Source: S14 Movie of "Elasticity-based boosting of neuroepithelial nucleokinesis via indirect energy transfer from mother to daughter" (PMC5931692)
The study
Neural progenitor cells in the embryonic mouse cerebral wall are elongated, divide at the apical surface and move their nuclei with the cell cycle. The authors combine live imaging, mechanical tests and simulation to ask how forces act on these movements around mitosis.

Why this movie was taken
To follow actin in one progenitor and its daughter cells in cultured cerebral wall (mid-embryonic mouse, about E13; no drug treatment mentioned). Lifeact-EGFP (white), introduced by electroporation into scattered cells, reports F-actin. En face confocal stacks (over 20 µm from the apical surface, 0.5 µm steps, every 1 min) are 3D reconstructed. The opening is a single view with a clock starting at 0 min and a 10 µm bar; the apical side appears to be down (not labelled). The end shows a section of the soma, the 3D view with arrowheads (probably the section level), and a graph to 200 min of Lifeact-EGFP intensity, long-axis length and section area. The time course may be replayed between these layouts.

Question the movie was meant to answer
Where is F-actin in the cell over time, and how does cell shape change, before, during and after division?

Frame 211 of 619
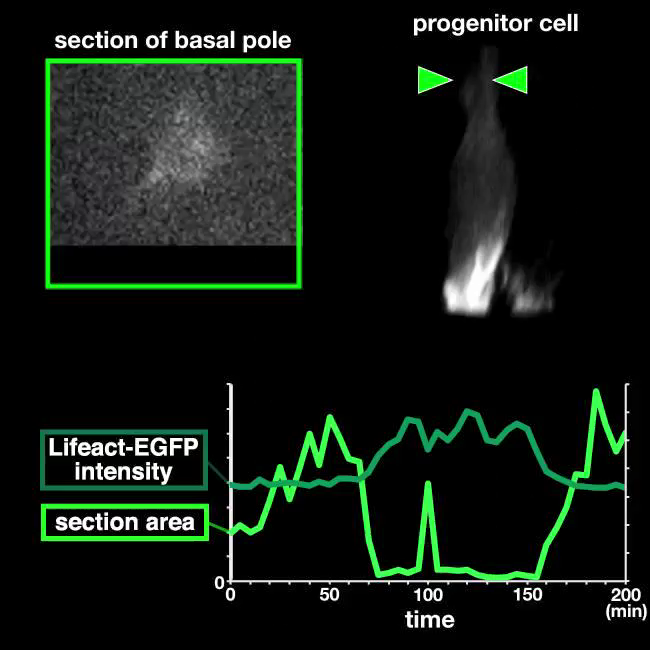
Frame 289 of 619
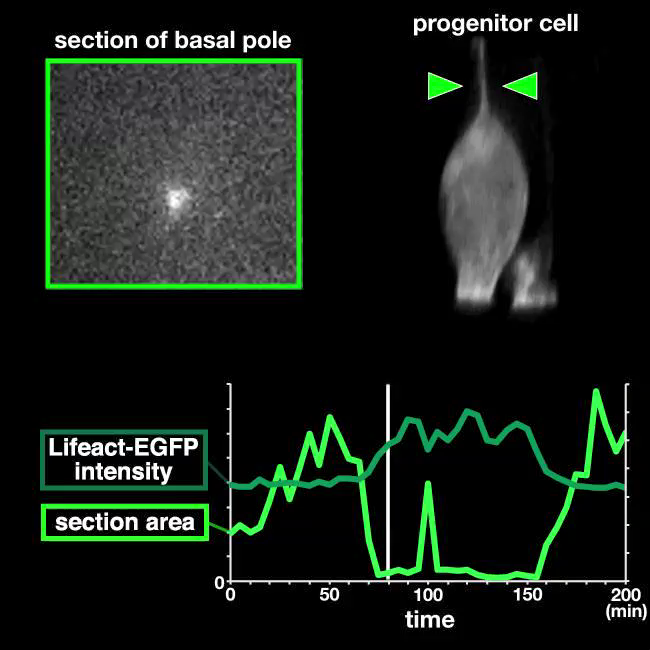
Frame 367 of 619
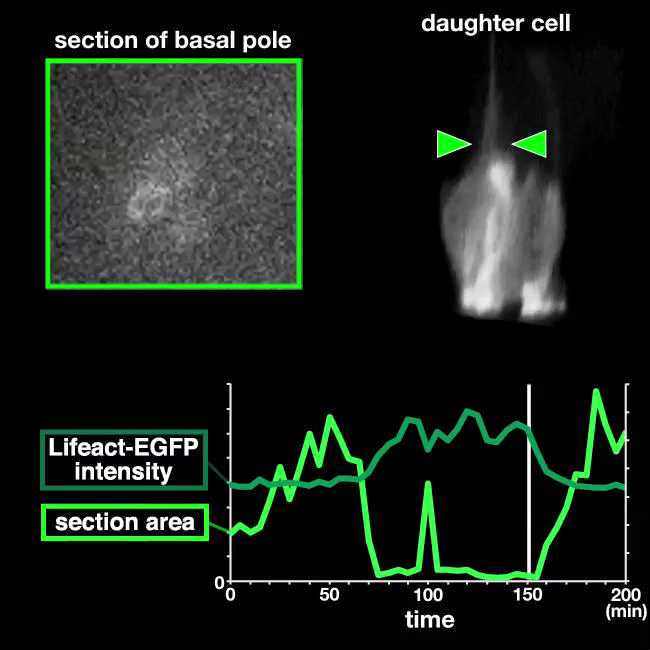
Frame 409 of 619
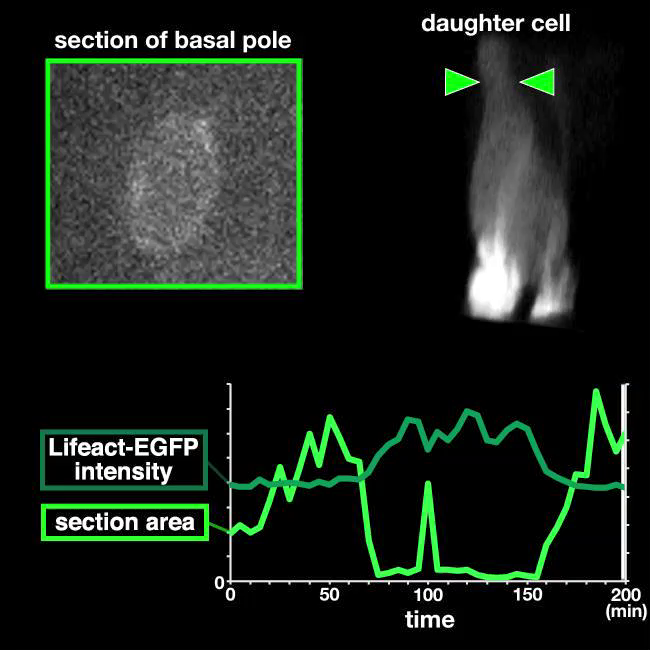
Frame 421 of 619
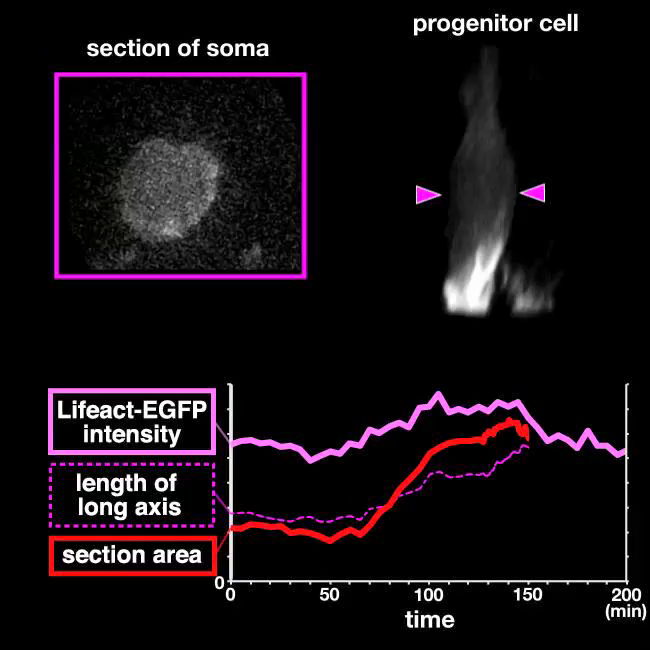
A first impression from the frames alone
Cortical actin changes reach the mid-soma before the basal pole, both entering and leaving mitosis. Seen: mid-soma Lifeact intensity starts rising at about 40 min and the basal section only at about 65 min. On exit, mid-soma returns to about its premitotic level by 160 min and the basal section by about 175 min. The notes give the exit delay but not its match at entry. Inference: the cortical state may spread apex-to-base, for example with a mitotic kinase or RhoA signal centred near the nucleus, or by cortical flow, so the soma stiffens first and the basal pole is emptied into it, and the soma softens before the process reopens. The basal curve is noisier and its section level moves with the cell.

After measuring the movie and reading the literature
Actin order around division is not resolved
In one dividing brain progenitor, whether actin changes first at the cell body or at its basal neck depends on how the signal is measured, so the proposed spread from body to neck on entering and leaving division is not established.

As a brain progenitor prepares to divide, its body rounds near the apical surface and the process above it thins to a thread. The question was whether cortical actin changes first at the body and later at the basal pole, both entering and leaving mitosis. Timing here rests on one cell. The tests that would settle it (raw stacks, each clone's numbers, a CDK1, RhoA or myosin sensor) could not be run, so cause and spread are untested.

On entry the evidence disagrees. In the plotted curves the soma's 40-min rise begins at the bottom of a dip and regains its earlier mean only at 60 min. The first sustained departure is basal 55 and soma 70 min with a baseline ending at 35-50 min, or 70 min for both with a 60-min baseline. Half-rise is basal 74.8, soma 80.1 min, with a noise interval for the difference of -15 to +7 min, and cross-correlation puts the basal pole 12 min ahead. Yet the 25% rise and the fitted ramp start favour the soma by 2 and 6 min.

The section pictures favour the soma more clearly: a bright rim is visible from about 50-64 min, leaving baseline at 50 min against 78 min for the basal spot. Three cautions apply. One early frame carries spiky protrusions, a longer baseline delays the soma onset to 60-100 min, and the basal spot is too variable to reveal a 20% early rise. Brightest-pixel onset in the same pictures runs the other way, about 100 min for soma.

On exit the soma is earlier by about 2-3 min at the 25, 50 and 75% levels, and by 4 min by cross-correlation, but later at 90%. Both leave the plateau at the same plotted point, 155 min. These gaps are at or below the 5-min plot step.

The two other cells, in S15, could not be scored. The published three-cell mean includes this cell, so it is not independent; by eye it has no 40-min soma onset and the basal pole reaches half-rise first. The source, the nearest paper I opened, states that actin accumulates near the basal pole, followed by thinning and rounding; its scheme shows the same.

I therefore do not claim synchrony or a basal-first order, only that no consistent soma-first order is resolved in 1 of 1 cell timed. A soma rim that brightens before the process collapses remains possible, as does basal brightening caused partly by thinning itself (r = -0.80 with area). Apex-to-base spread is not shown.

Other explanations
1. Soma first, spreading to the basal pole (first reader). For: soma rim 50-60 against basal blob 78 min in the section pictures, ramp start, 25% rise, small exit lag. Against: plotted 2-SD onset, half-rise and cross-correlation at entry; basal section insensitive to a small early rise; 90% fall reversed. About 12% for a soma lead at both entry and exit in this cell; mechanism untested.
2. Basal pole first at entry (the paper's account). For: plotted basal onset 55 against 70 min, half-rise, published mean. Against: half-rise interval includes zero; section pictures show an early soma rim. About 35%, as a real order finer than this cell resolves.
3. Different events rather than one spreading state: a soma rim from about 50-60 min, then basal brightening when the process thins to a thread (plotted area 0.58 at 65 min to 0.04 at 75 min). For: timing and the area anticorrelation. Against: correlation only, and the plotted basal signal drifts up already at 55 min. About 30%.
4. Bleaching or display scaling. Against: both curves return near baseline. About 5%. (Rivals overlap and do not sum to 100.)

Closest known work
Nearest: PMC5931692 (source, passages opened). Same cells and curves; it describes basal-pole accumulation first and does not compare delays.
PMC2791877 (passages opened): zebrafish retina; actin and active myosin basal to nuclei, actin absent from the basal process during mitosis; no soma-to-base delay in passages read.
PMC4359025 (passages opened): fly notum; Ect2/Pbl leaves the nucleus and lateral cortical actomyosin rises in prophase; no basal-process delay in passages read.
PMC5636809 (passages opened): starfish oocyte contraction wave guided by a CDK1-cyclin B gradient, starting far from the nucleus.
PMC3763371 (abstract only): Ect2 activates RhoA in prophase for rounding.
Left as new: only an unresolved question about order within one cell.

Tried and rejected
Otsu thresholding of the basal section failed when the process was a thread; replaced by a brightest-blob measure, which still varies widely. Projection kymographs of S14 and both S15 cells follow soma descent, width and the apical endfoot, so they were not used to time onsets. My first report said that the soma rim gave no clean onset; the repeat shows one at 50-60 min that depends on the baseline, and this is corrected here.

